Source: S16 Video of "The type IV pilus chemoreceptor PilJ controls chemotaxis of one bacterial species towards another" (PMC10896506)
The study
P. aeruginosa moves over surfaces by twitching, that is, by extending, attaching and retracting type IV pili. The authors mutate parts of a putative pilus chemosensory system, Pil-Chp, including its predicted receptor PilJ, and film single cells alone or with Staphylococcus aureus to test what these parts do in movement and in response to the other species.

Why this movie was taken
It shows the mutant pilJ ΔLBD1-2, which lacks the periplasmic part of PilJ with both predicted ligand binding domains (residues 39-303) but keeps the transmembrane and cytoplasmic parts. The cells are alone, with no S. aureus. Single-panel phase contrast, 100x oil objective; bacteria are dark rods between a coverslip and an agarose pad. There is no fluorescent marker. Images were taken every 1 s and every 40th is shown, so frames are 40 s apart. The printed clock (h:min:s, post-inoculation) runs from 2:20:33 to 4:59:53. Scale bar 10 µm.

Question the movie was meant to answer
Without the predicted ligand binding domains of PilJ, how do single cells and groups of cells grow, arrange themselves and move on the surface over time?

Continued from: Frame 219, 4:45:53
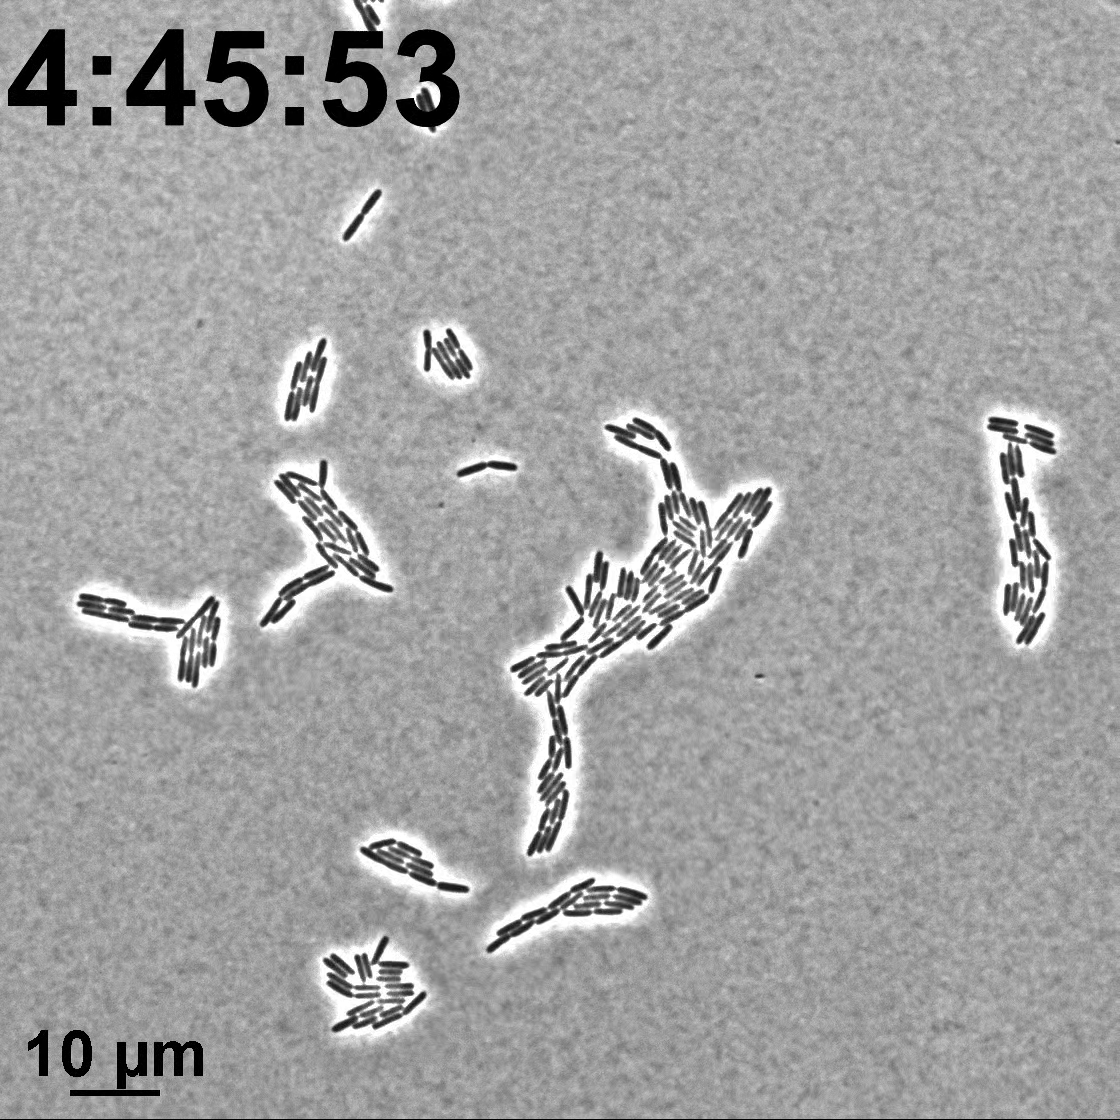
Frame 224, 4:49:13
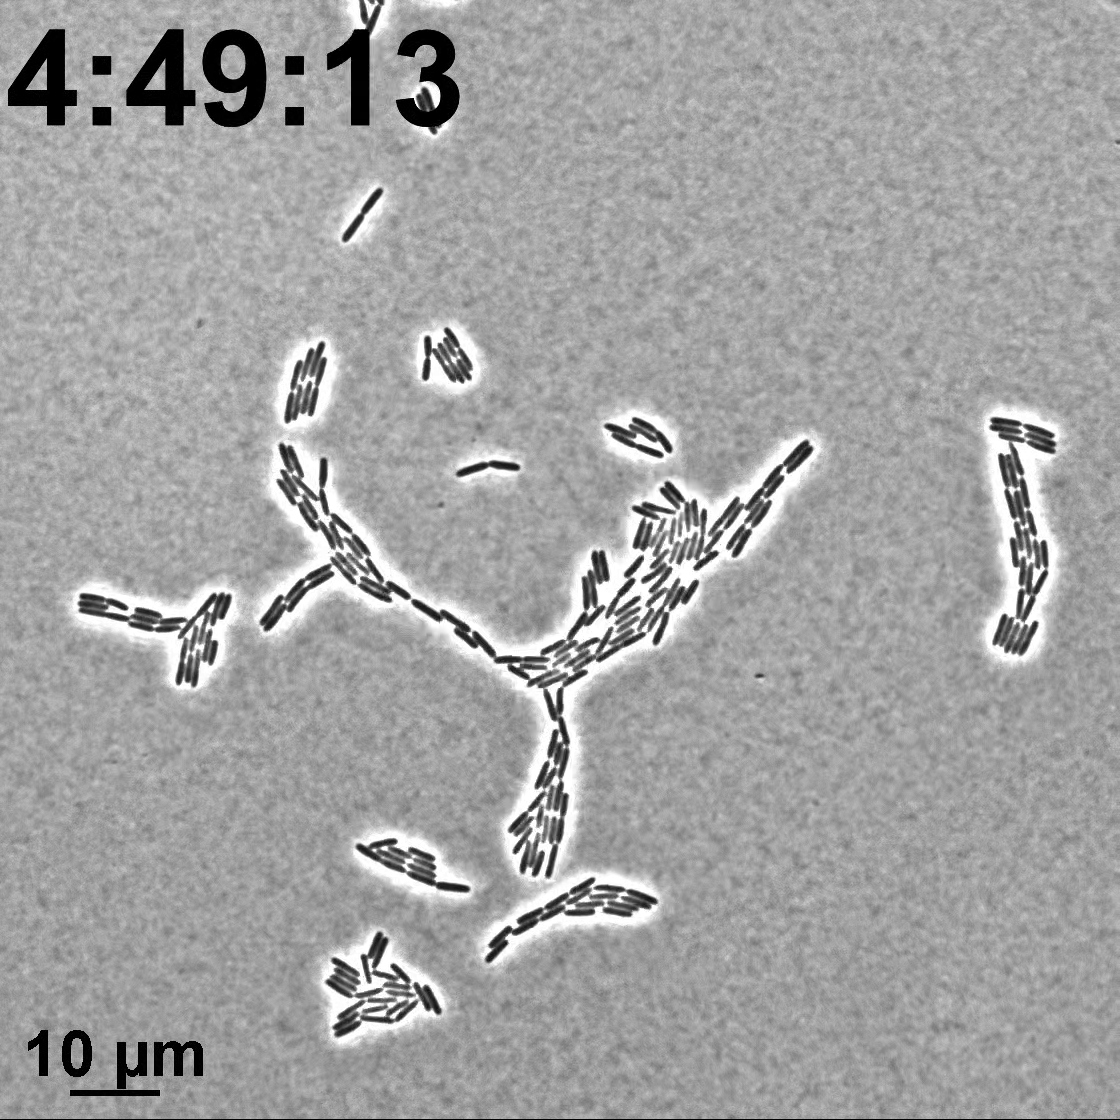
The mutant cells break one bridge and build a longer one. By 4:46:33 the raft's thin side arm has snapped: its linking rods draw back into the raft while about five outer rods stay put, so the pull came mainly from the raft side.

At the raft's other end, one rod swings outward by 4:47:13 and pauses. It then leads a single-file chain, advancing about 4 µm by 4:48:33, and the remaining 7 µm or so to the neighbouring packet closes within the next 40 s. Growth is far too slow for that, so pili are probably pulling rods out one behind another. The packet's near end barely shifts, while its far end extends about 3 µm away, stretching it. The lead rod set off facing the packet, but one bridge cannot show attraction.

Over those last 40 s the raft's opposite tip also jumps about 4 µm and its middle loosens, as expected if cells pull outward at both ends. Both isolated rods stay in place.

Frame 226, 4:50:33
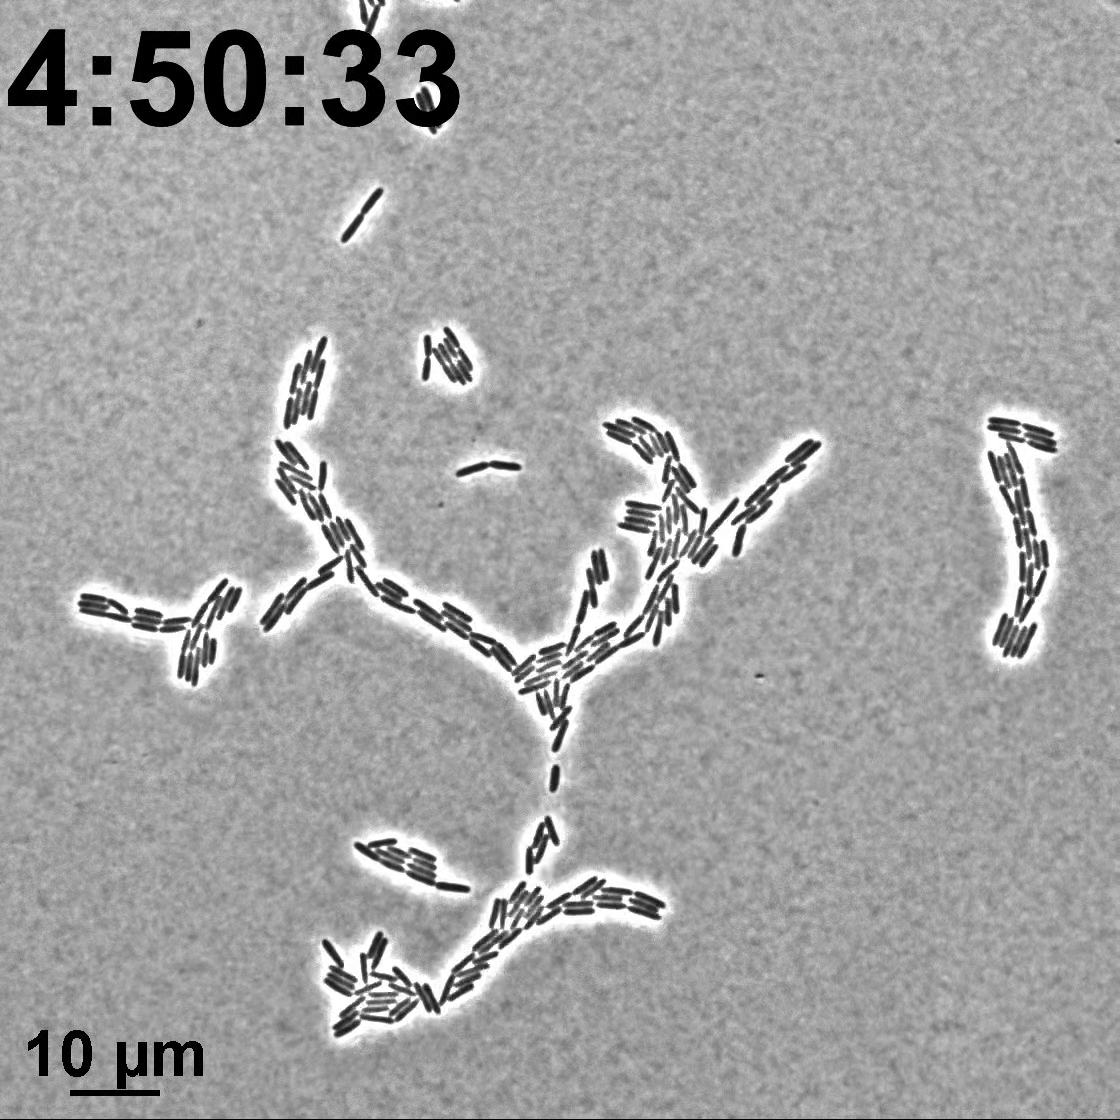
The mutant cells break one bridge and use the freed rods to build another, so the colony's connections are rewired in 80 s. The lower branch snaps by 4:49:53. Its outer fan of rods runs about 5 µm into the curved packet, while the rods above the break draw back toward the raft by 4:50:33, as expected from opposing pulls. Rods then stream along the packet's near end, closing the roughly 7 µm gap to the splayed group at about 10 µm/min. They leave a small cluster and one lone rod in their wake, apparently shed where side contacts were few.

Rods at the raft's upper end also cross about 3 µm by 4:49:53 to the small outer group they had lost a few minutes earlier, so a snapped link can be remade. The raft's middle thins as its chain to the other packet thickens from single file to staggered pairs, so rods probably move into the bridge by pilus pulling; growth is too slow. Both older isolated rods stay put despite this nearby burst, so activity remains local.

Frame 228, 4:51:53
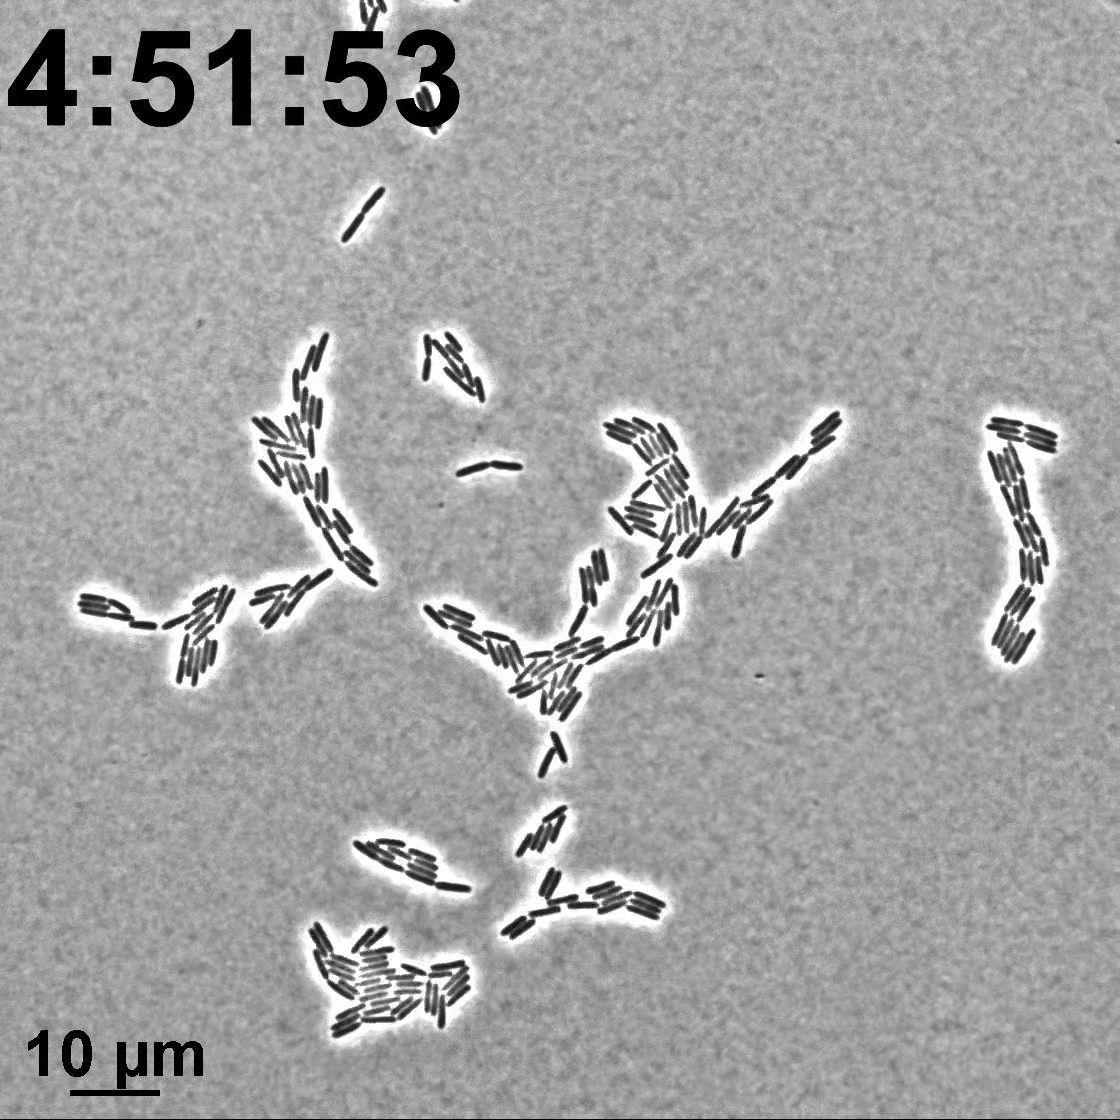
The mutant cells pull two bridges apart, and the rods withdraw into the groups at either end. By 4:51:13 the streaming rods have parted from the curved packet and run into the splayed group at roughly 10 µm/min. They thicken it into a compact, many-rod block that then mostly repacks. The outer part of the curved packet barely shifts, so its weakest contacts probably gave way to pulling at one end.

The raft's long chain thins to single file by 4:51:13 and snaps by 4:51:53, leaving about 6 µm of open surface. One side joins the small group above it as the other bunches toward the branch point, consistent with opposing pilus pulls. The lower tip first reaches the recently shed lone rod, then draws back and leaves two rods behind, so shedding can be undone and repeated.

Elsewhere, the far side arm's tip advances about 4 µm and stretches into a thin chain. Both older isolated rods stay put.

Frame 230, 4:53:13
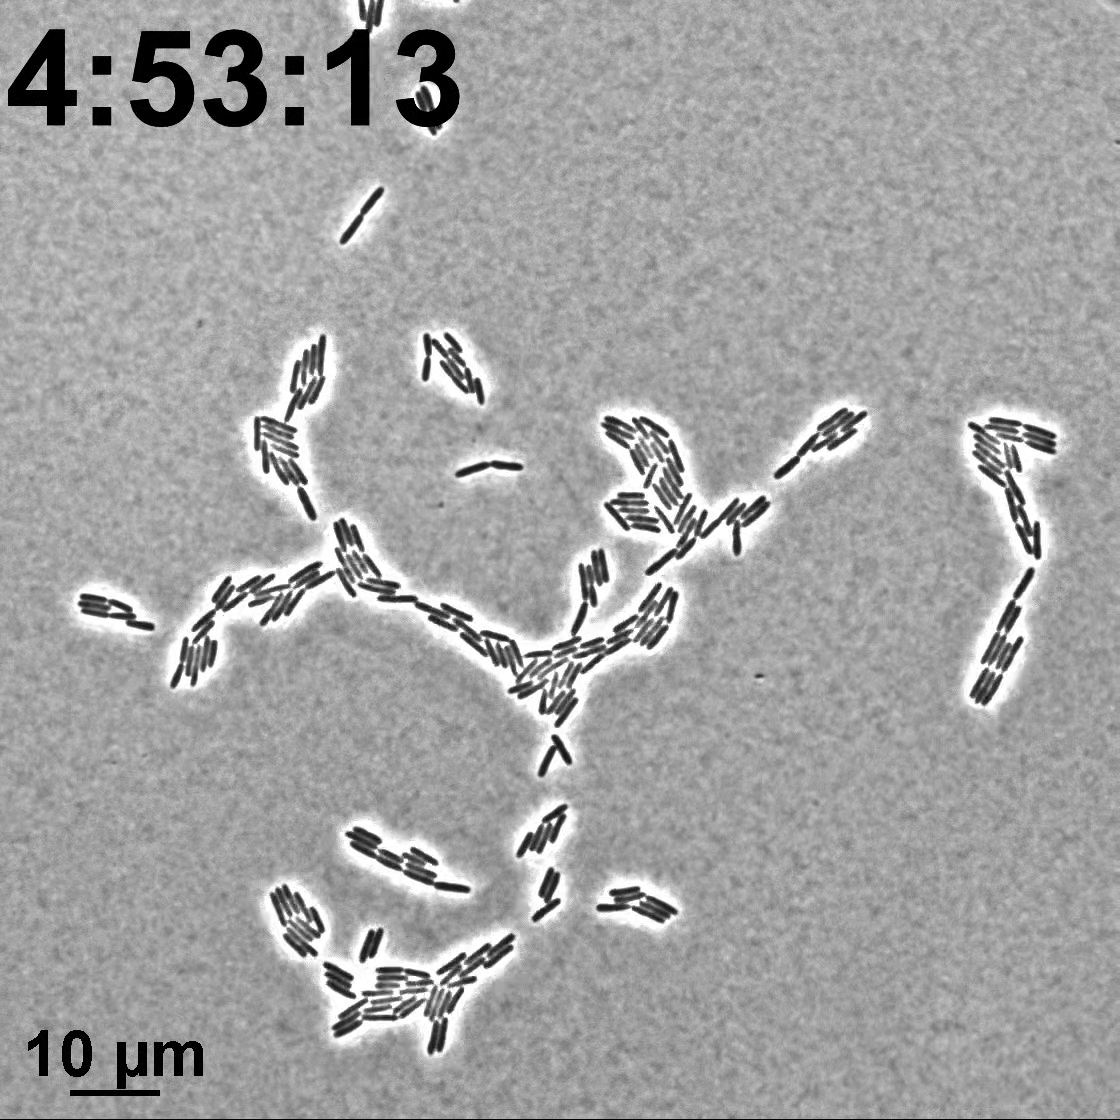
The mutant cells rebuild the raft's snapped chain from the opposite bank while losing other links, so contacts are traded and the colony does not merge steadily. Between 4:52:33 and 4:53:13 a block of rods tears from the neighbouring packet and the 6 µm gap closes, while the raft's tip barely shifts. A nearby group linked to this packet before the crossing, as four outer rods lost their contact with that group.

Lower down, the curved packet and the splayed group bridge about 6–7 µm by 4:52:33. The bridge then snaps: rods withdraw to the splayed group, about five remain at the far end, and a few are stranded between. About nine rods also break from the splayed group's other side. Such paired movements fit pilus pulls outward from several ends.

The far side arm's tip detaches, and the stalled former fast raft splits as its lower half slides about 5 µm. Both older isolated cells now look like end-to-end daughter pairs, still in place, so division alone has not mobilised them.

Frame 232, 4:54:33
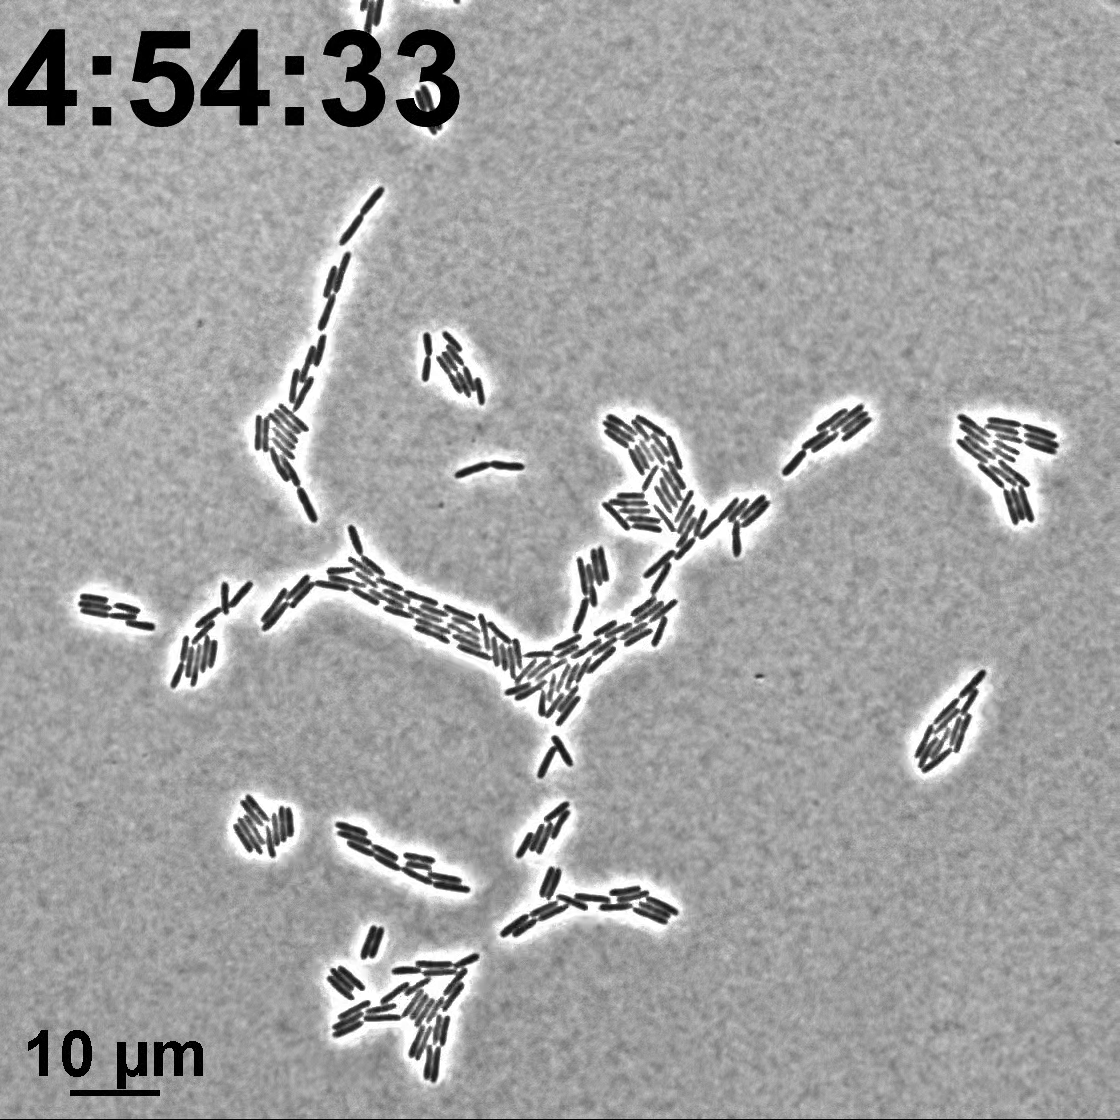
The mutant cells are pulling rods inward along the raft while its side links break. By 4:53:53 the newly joined branch tears near its far end. Rods on the raft side draw back, the steep block at the junction pours into the chain, and by 4:54:33 a thin link has become a cable three or four rods wide. Growth could not supply so many rods in 80 s, so pilus pulling along the raft is likely.

The stalled former fast raft confirms opposing pulls. Its lower half moves away about 11 µm, at roughly 8 µm/min, as the upper half's tail withdraws and bunches. The packet shed by the splayed group travels similarly fast, then fans out and probably loses its shared heading. Nearby, stranded rods link with the five-rod group.

After 4:53:53, rods string out from the upper group at about 10 µm/min and nearly reach one isolated pair. That pair stays still, so the approaching group does the moving.

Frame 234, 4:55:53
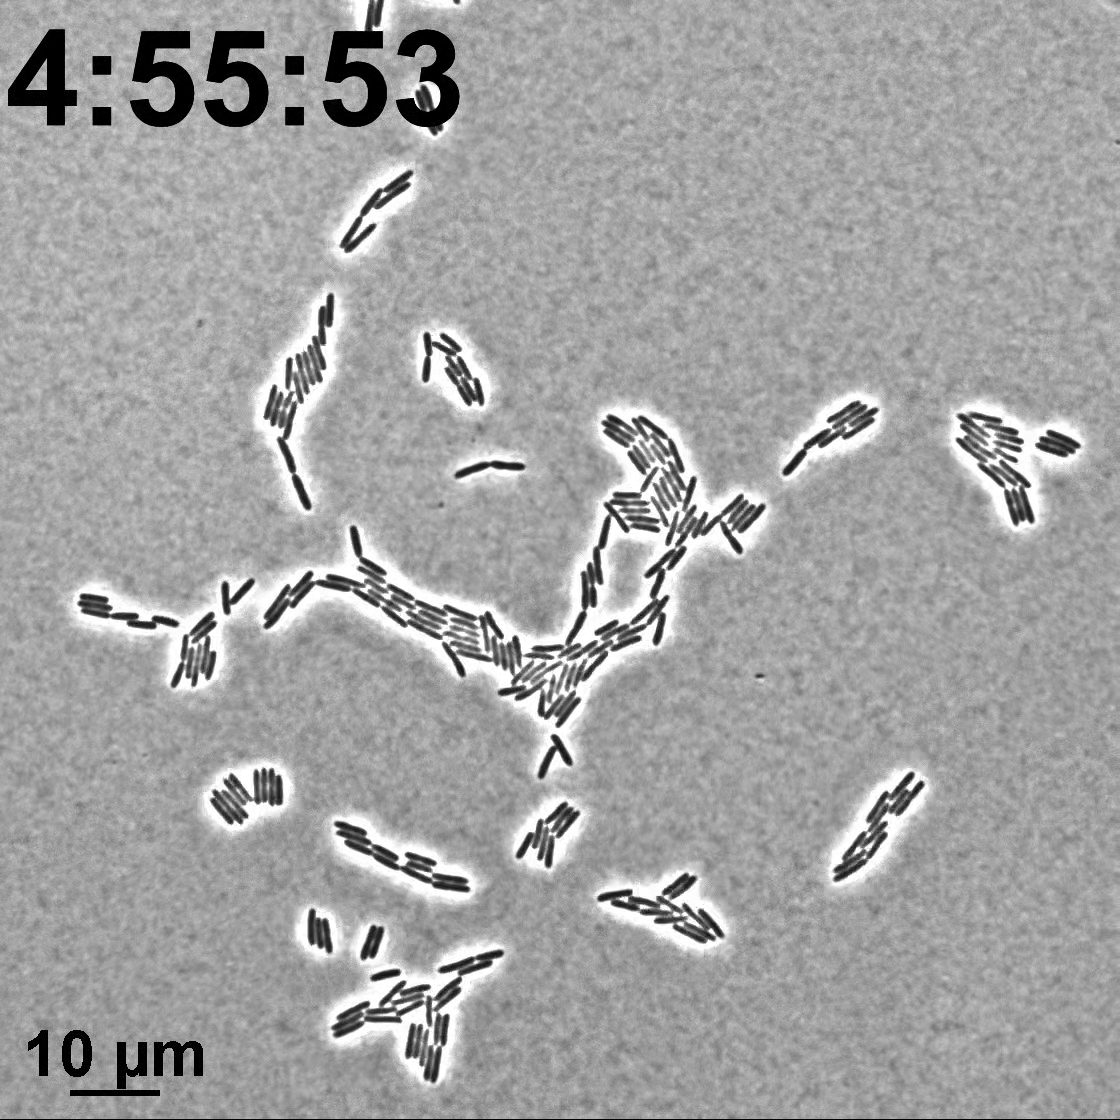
The mutant cells close a ring in the colony while chains elsewhere snap and contract. By 4:55:13 the small block beside the raft draws out into a thin chain and crosses about 4 µm to the neighbouring packet, adding a second bridge beside the existing one. At the colony's far side, front rods of one group similarly reach the next while its rear stays put. Both fit pilus pulling by leading cells.

Opposite pulls probably break the upper group's long chain by 4:55:13. Its three leading rods have reached the isolated pair and lie alongside it, while the rest bunch back into the block. By 4:55:53 newcomers slide ahead of the pair, which keeps its place among them. Lower down, the linked five-rod group moves off lengthwise, as two of its rods apparently join the small cluster left behind.

The lower half of the former fast raft sustains about 9–12 µm/min, stretching and then repacking without losing its heading. Three rods also break from the otherwise stalled upper half. The other isolated pair stays put, so activity remains uneven.

